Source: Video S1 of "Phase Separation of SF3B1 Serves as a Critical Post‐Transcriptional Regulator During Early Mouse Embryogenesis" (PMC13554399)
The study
The authors examine what SF3B1, a core spliceosome protein, does in mouse preimplantation embryos, and whether it can phase separate in the test tube and in cells. They compare full-length SF3B1 with its disordered N-terminal region (IDR, residues 1–468) and its C-terminal part.

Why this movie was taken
It is part of the fluorescence recovery after photobleaching (FRAP) tests on cultured human HEK293T cells transfected with GFP-tagged SF3B1 constructs. The text cites this video for the GFP-SF3B1 IDR construct; the file's own caption does not name it, and the related figure legend lists other constructs, so the construct is not fully certain. Green is the GFP fusion protein; brightness reflects its amount. A chosen region containing a GFP spot is bleached with a 488 nm laser; its position is not marked in the frames shown. Single confocal panel. The printed clock (red) runs from about −5 s to 1 min 6 s in 16 frames, with time 0 probably the bleach. Scale bar 10 µm.

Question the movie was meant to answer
After bleaching, does the GFP signal in the targeted spot change over the following minute, and if so how fast and how much?

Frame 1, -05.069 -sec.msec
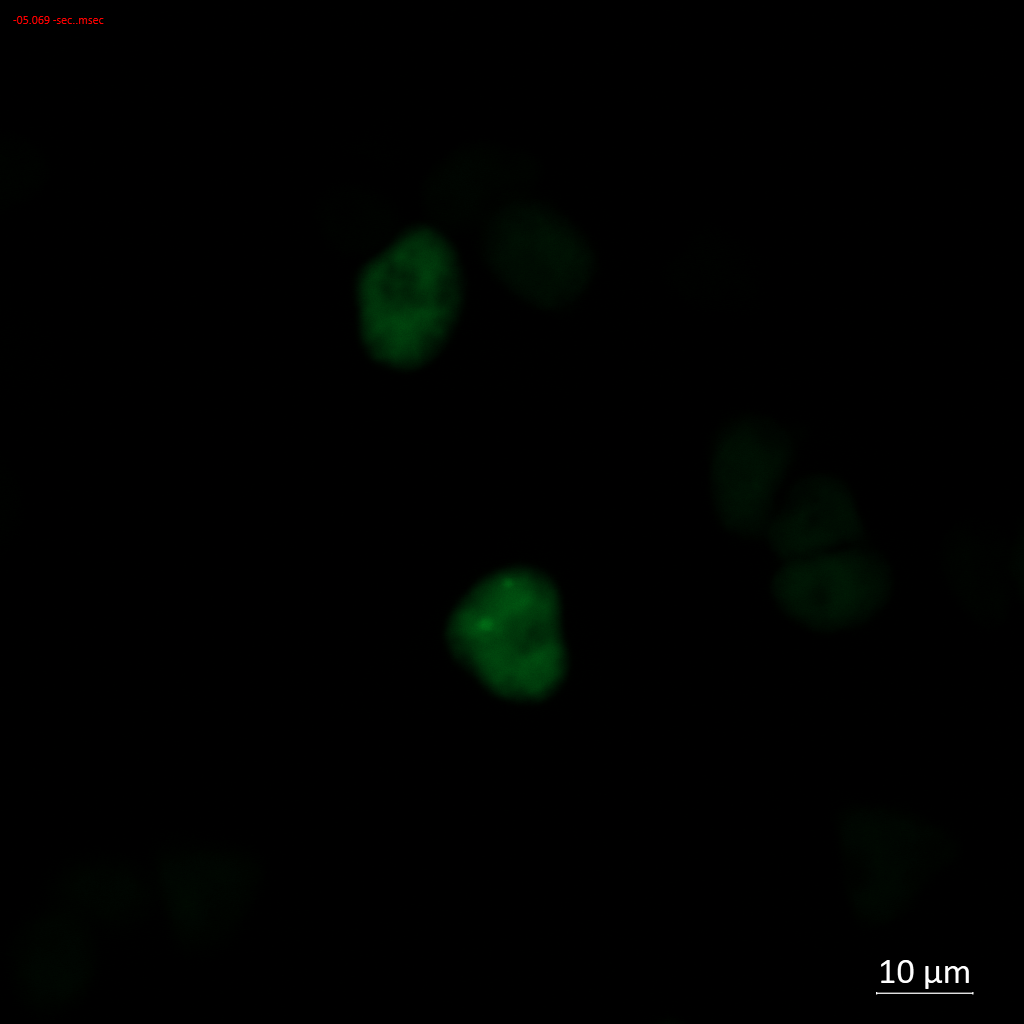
These HEK293T cells are holding a GFP-tagged SF3B1 construct, probably the disordered N-terminal region, almost entirely in their nuclei: the signal fills ovals roughly 10–14 µm long, and the cytoplasm is essentially dark. Full-length SF3B1 works in the U2 snRNP, where its C-terminal HEAT repeats help clamp the intron branch site. Its flexible N-terminal part carries nuclear-import signals and short motifs that bind other splicing factors, and weak multivalent contacts of this kind can concentrate proteins into condensates.

Expression varies, as expected from transient transfection, with two strongly expressing nuclei among several faint ones. In both, most of the fusion protein is spread through the nucleoplasm, with dimmer patches that are probably nucleoli. One nucleus also gathers it into two small foci, the larger about 1–2 µm across. These stand only modestly above the surrounding pool, so much of the protein remains outside them. They could be condensates, speckle-associated sites or overexpression aggregates; shape alone cannot decide.

This is the state before bleaching. Bleaching destroys GFP fluorescence without removing the protein, so a focus can regain signal within a minute essentially only if unbleached molecules move in. Fast refilling would indicate a mobile, exchanging population; a persistent deficit would suggest stable binding or a solid-like assembly.

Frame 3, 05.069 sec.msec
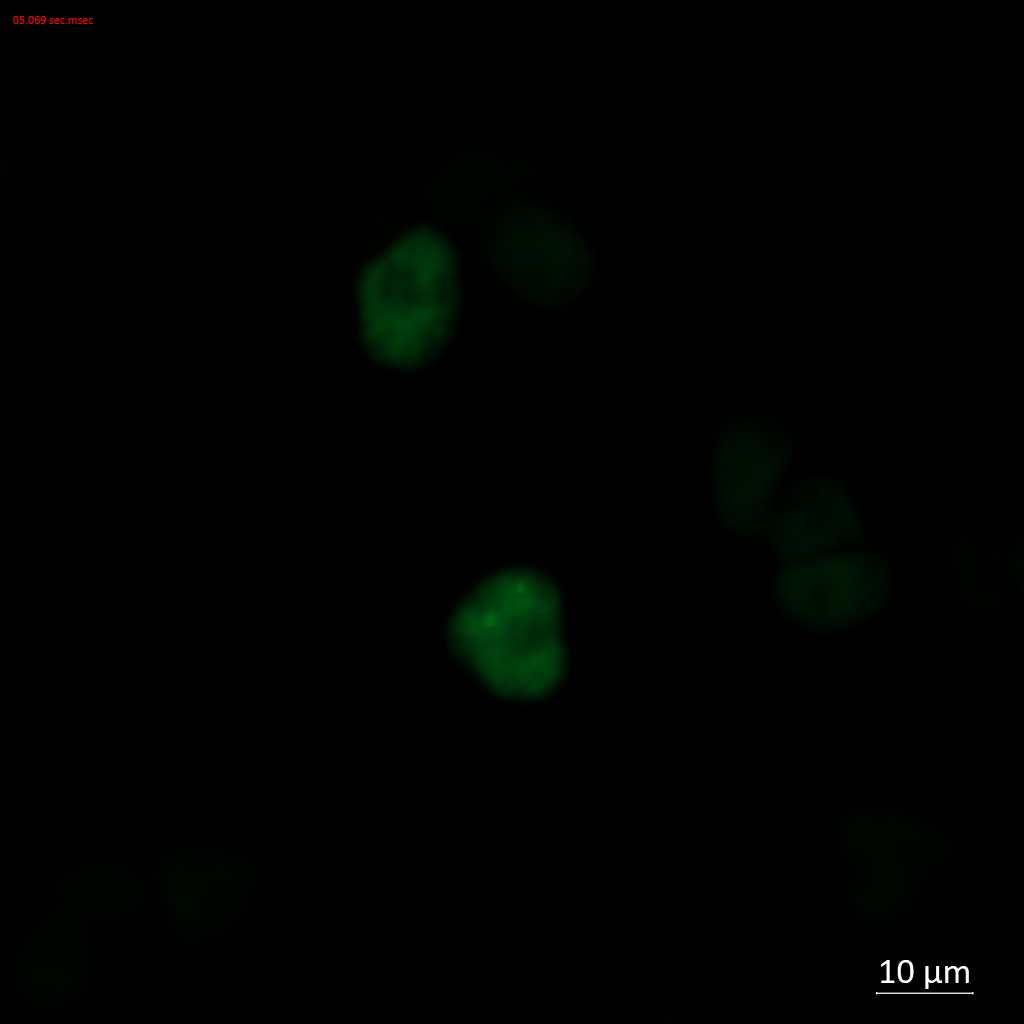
The two foci of GFP fusion protein move through the nucleoplasm while the nucleus around them nearly keeps its outline. The smaller focus, near the nuclear edge, slides about 1.4 µm in 10 s, already about 1 µm along at time 0, and the larger shifts a little over half a micrometre. In other work, chromatin loci usually jiggle over shorter distances on this timescale, so these assemblies are probably not firmly tethered to chromatin. They stay nearly the same distance apart, so some shared movement of the nuclear interior is also possible. Mobility of a whole focus does not show that its molecules exchange.

The larger focus loses contrast: its excess over the nucleoplasm falls by about 12% at time 0 and nearly a fifth by 5 s, beyond the 1% per frame by which every nucleus fades under imaging light. It hardly narrows, no focus goes dark, and no bleached hole appears in the nucleoplasm. This could be what remains of a weak bleach, or of a deeper one already partly refilled. But the nuclear margin beside the foci also draws in by 0.1–0.2 µm, so a small change of depth or shape could equally dim the focus.

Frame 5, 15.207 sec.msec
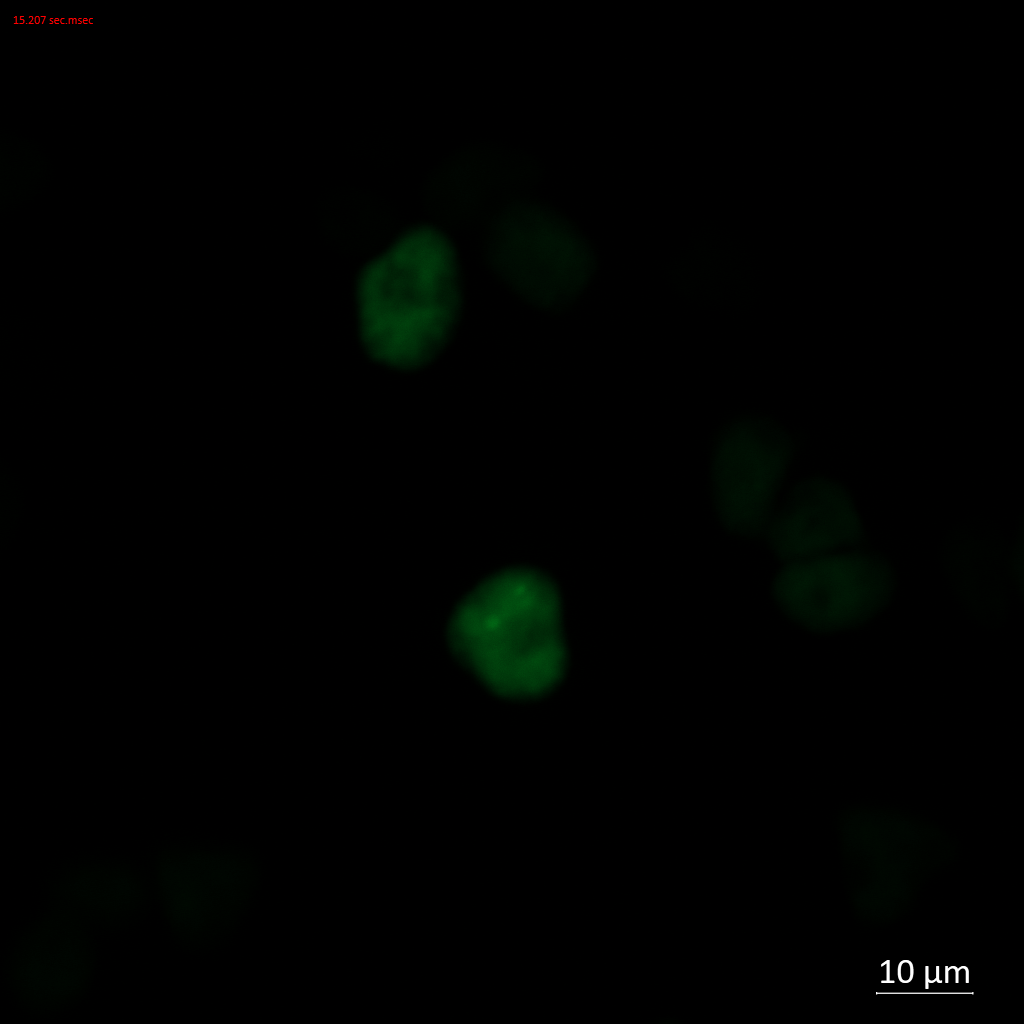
The larger focus of fusion protein reaches its faintest at 10 s, with about a fifth of its starting contrast gone, and begins to brighten again by 15 s. The dip is shallow, but the upturn exceeds the flicker of plain nucleoplasm once the steady imaging fade is allowed for. Exchange with the soluble pool could produce such a rise. Yet a single bleach at time 0 should leave its deepest deficit at once, whereas this one deepened slightly for 10 s, which fits a focus drifting in depth at least as well. In other work, unbound proteins of this size cross a micrometre of nucleoplasm in well under a second, so a hole in the soluble pool could have closed before it was imaged.

The foci also move less. The larger shifts about half a micrometre and the smaller only about 0.2 µm, inside an almost unchanged nuclear outline. The earlier 1.4 µm slide was therefore not steady travel, which weakens the case for untethered foci. They now look more like bodies jostling in a confined space, perhaps hemmed in by chromatin.

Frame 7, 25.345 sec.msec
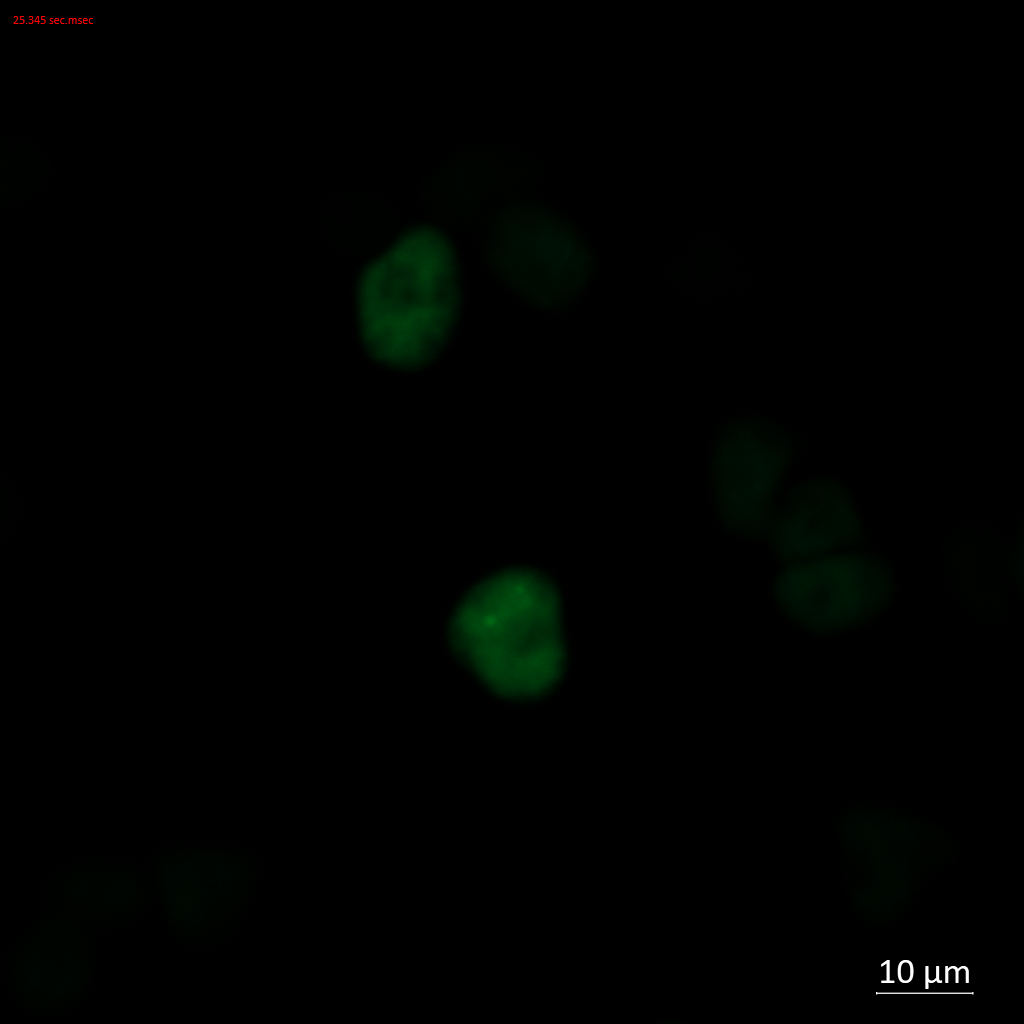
The larger focus of fusion protein regains its original peak contrast by 20 s, then slips slightly by 25 s. It also becomes more compact, narrowing from about 1.3 to 1.1 µm across, and its excess signal summed over the whole spot does not rise. The peak therefore returns mainly because the protein looks more concentrated at the centre, as expected if the focus sharpened in the optical section or compacted, rather than by clear net refilling from outside. The surrounding pool and the other strongly expressing nucleus, a useful reference, fade together by about 1% per frame, as imaging light would cause. The smaller focus is fainter at the end, but it was clear 5 s earlier, so a slight move out of the focal plane explains this as well as loss of protein.

Focus movement now reverses: the larger shifts about 0.6–0.7 µm and then returns roughly halfway, while the smaller makes a shorter out-and-back move. This strengthens the case for confined jostling, probably within a pocket between chromatin domains. The two foci also keep apart, with no sign of fusion that would point to liquid behaviour.

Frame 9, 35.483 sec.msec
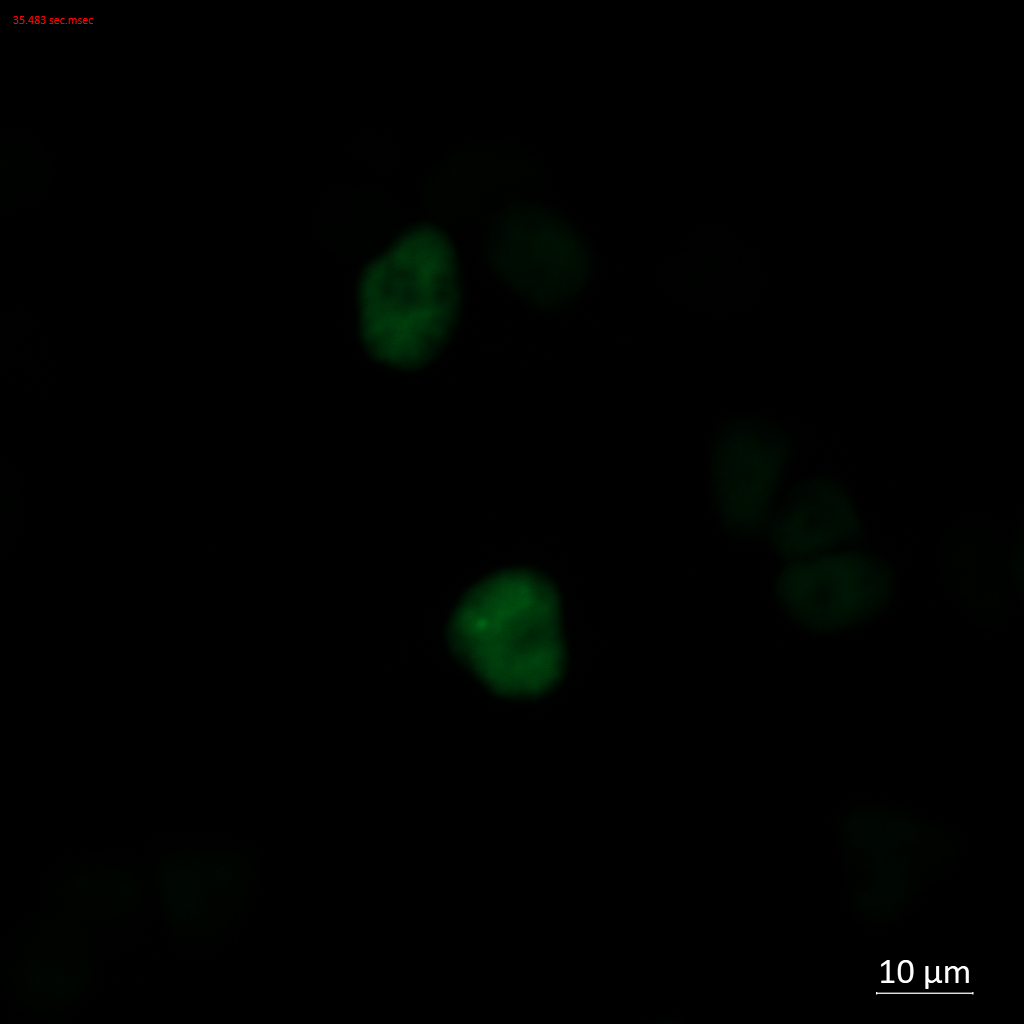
The two foci of fusion protein now move independently. In the first 5 s the larger shifts about 0.8 µm and the smaller about 0.5 µm toward the nuclear edge, widening the gap between them from roughly 4.6 to 5.8 µm while the nuclear outline holds. This argues against the shared movement of the nuclear interior suggested earlier. The larger focus ends about 1 µm from its 25 s position, so any pocket confining it is probably at least a micrometre across.

By 35 s the smaller focus barely stands out from the nucleoplasm, although it was distinct 5 s before. It has probably left the optical section, as its earlier fading and return would suggest, but dispersal of its protein into the soluble pool is possible; its reappearance would favour the first.

The larger focus remains compact, and its peak holds close to the level regained by 20 s. Whether molecules entered it or it merely came back into sharper view is still unresolved. A moving focus also complicates FRAP, because a fixed measurement region would mix movement with molecular exchange.

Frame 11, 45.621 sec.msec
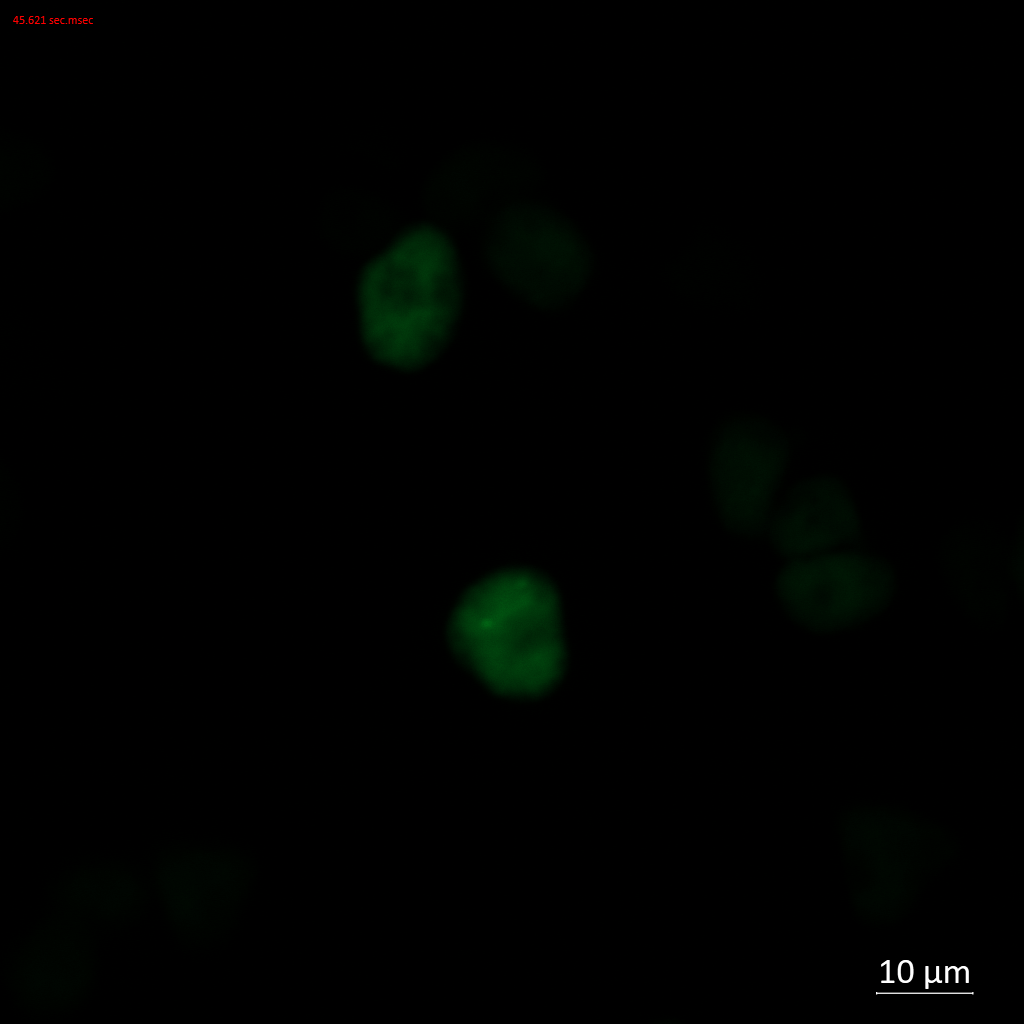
The smaller focus of fusion protein is back by 40 s and still there at 45 s, as a faint point near the nuclear edge with about four-fifths of its 30 s contrast. It lies within about 0.2 µm of where it was before it faded, some 5.6–5.9 µm from the larger focus. Return to nearly the same place favours an assembly that moved out of the optical section and back over one that dispersed. Dissolving and re-forming at a fixed site is less likely but not excluded. Its returning signal should not be read as FRAP recovery, because it was visible well after the probable bleach and faded only later.

The larger focus keeps jostling, taking two steps of roughly 0.3–0.4 µm in different directions and ending about 0.5–0.6 µm further into the nucleus, which fits confined motion. It stays compact, and its contrast dips only slightly at 45 s, by about as much as it has varied since 20 s. Its signal is therefore close to a plateau, which would fit exchange already completed, or little bleaching in the first place.

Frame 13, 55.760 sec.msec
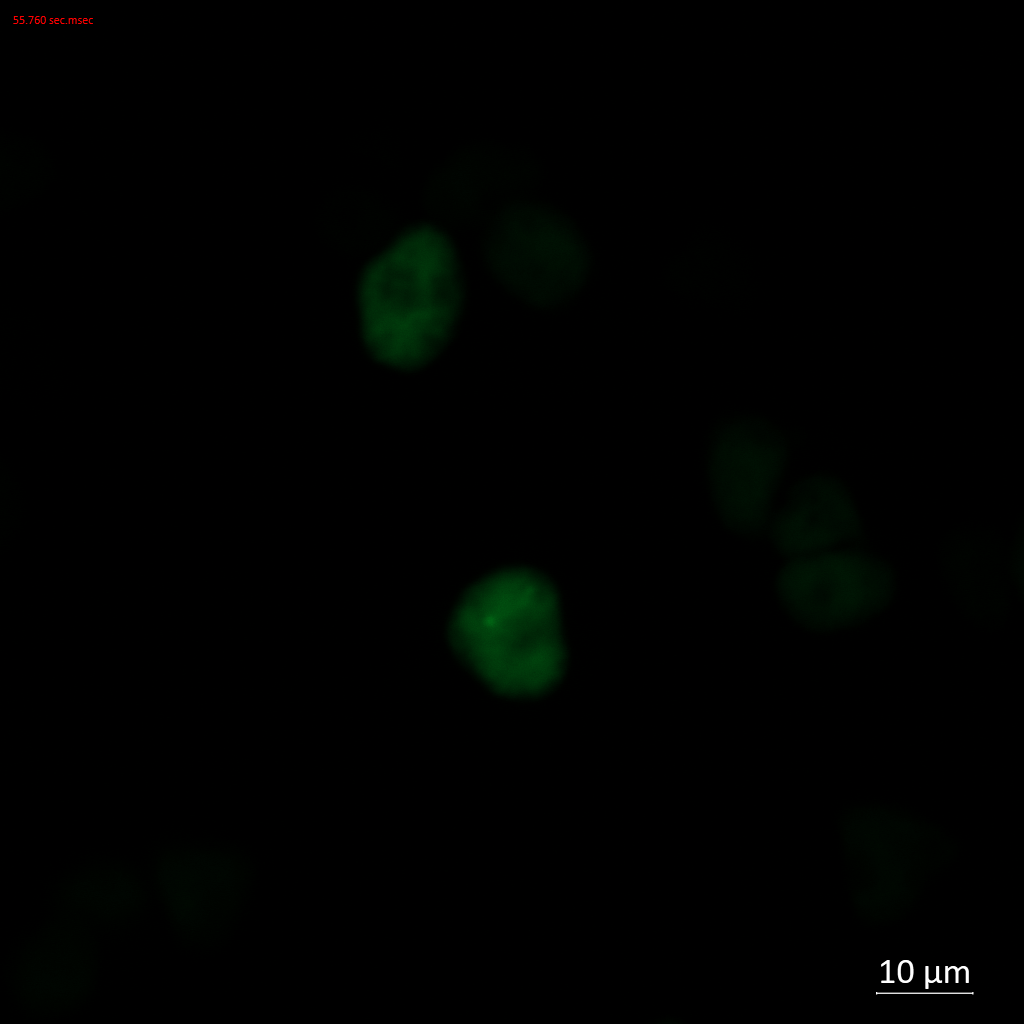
The smaller focus of fusion protein moves about 1 µm deeper into the nucleus by 50 s and fades, but it does not disappear. It remains a weak spot that still stands out from the nucleoplasmic texture at 50 and 55 s, shifting another 0.6–0.7 µm between them. Its contrast is now about a fifth below that at 45 s. A small body that moves while partly outside the thin optical section fits this better than one that dissolves and re-forms, although the spot is too weak to identify with complete confidence.

The larger focus makes one short step of about 0.4 µm in the first 5 s, then moves only about 0.2 µm, in keeping with confined jostling. It stays compact and modestly brighter than the surrounding pool, and its contrast returns to its earlier level after the small dip at 45 s. The reference nucleus changes only by the steady imaging fade. Nearly a minute after the probable bleach, then, the focus shows no slow refilling over tens of seconds. Only a shallow early dip was seen, so the exchange rate remains unknown.

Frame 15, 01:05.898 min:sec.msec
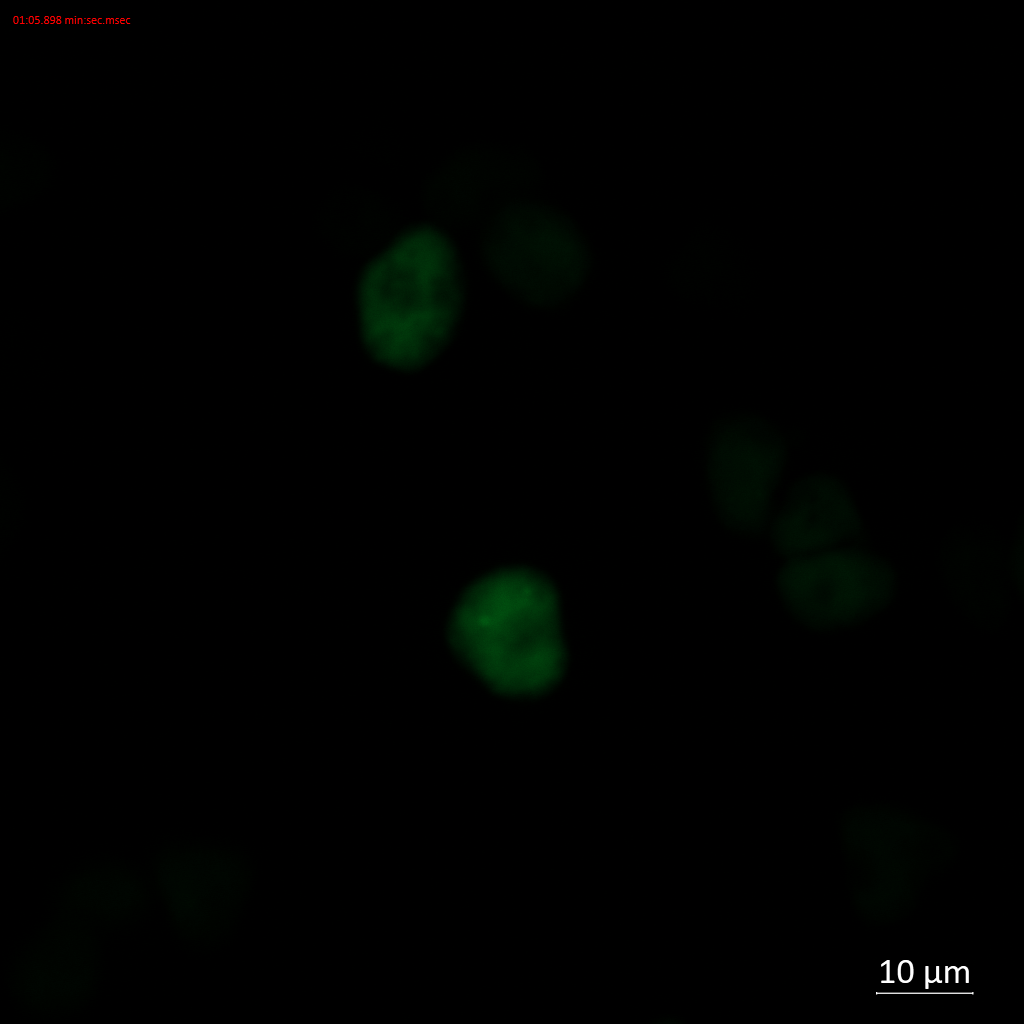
The larger focus of fusion protein keeps jostling, moving about 0.4 µm by 1:00 and then about 0.7 µm in another direction, toward the nearby nuclear edge. It finishes a little over half a micrometre from where it began this interval, which again fits confined motion. With that last step its contrast drops by about a quarter, while the reference nucleus shows only the steady imaging fade. No bleach is expected this late, so movement partly out of the optical section is the likelier cause, though loss of protein is possible. The drop is as large as the early dip around the probable bleach, which shows that movement alone could have produced that one. The smaller focus persists as a faint spot, nearly still over the last 5 s.

Over the whole minute the nuclear margin near the foci has advanced about 0.3 µm and part of the opposite margin has drawn back about half a micrometre, so the nucleus itself slowly shifts or changes shape. The larger focus's only recovery-like change is a shallow early dip, reversed by 20 s. That gives no reliable recovery rate or mobile fraction: fast exchange, a weak bleach and movement in depth remain indistinguishable. Measurements that follow the moving focus in 3D, with faster sampling around the bleach, would be needed to separate them.

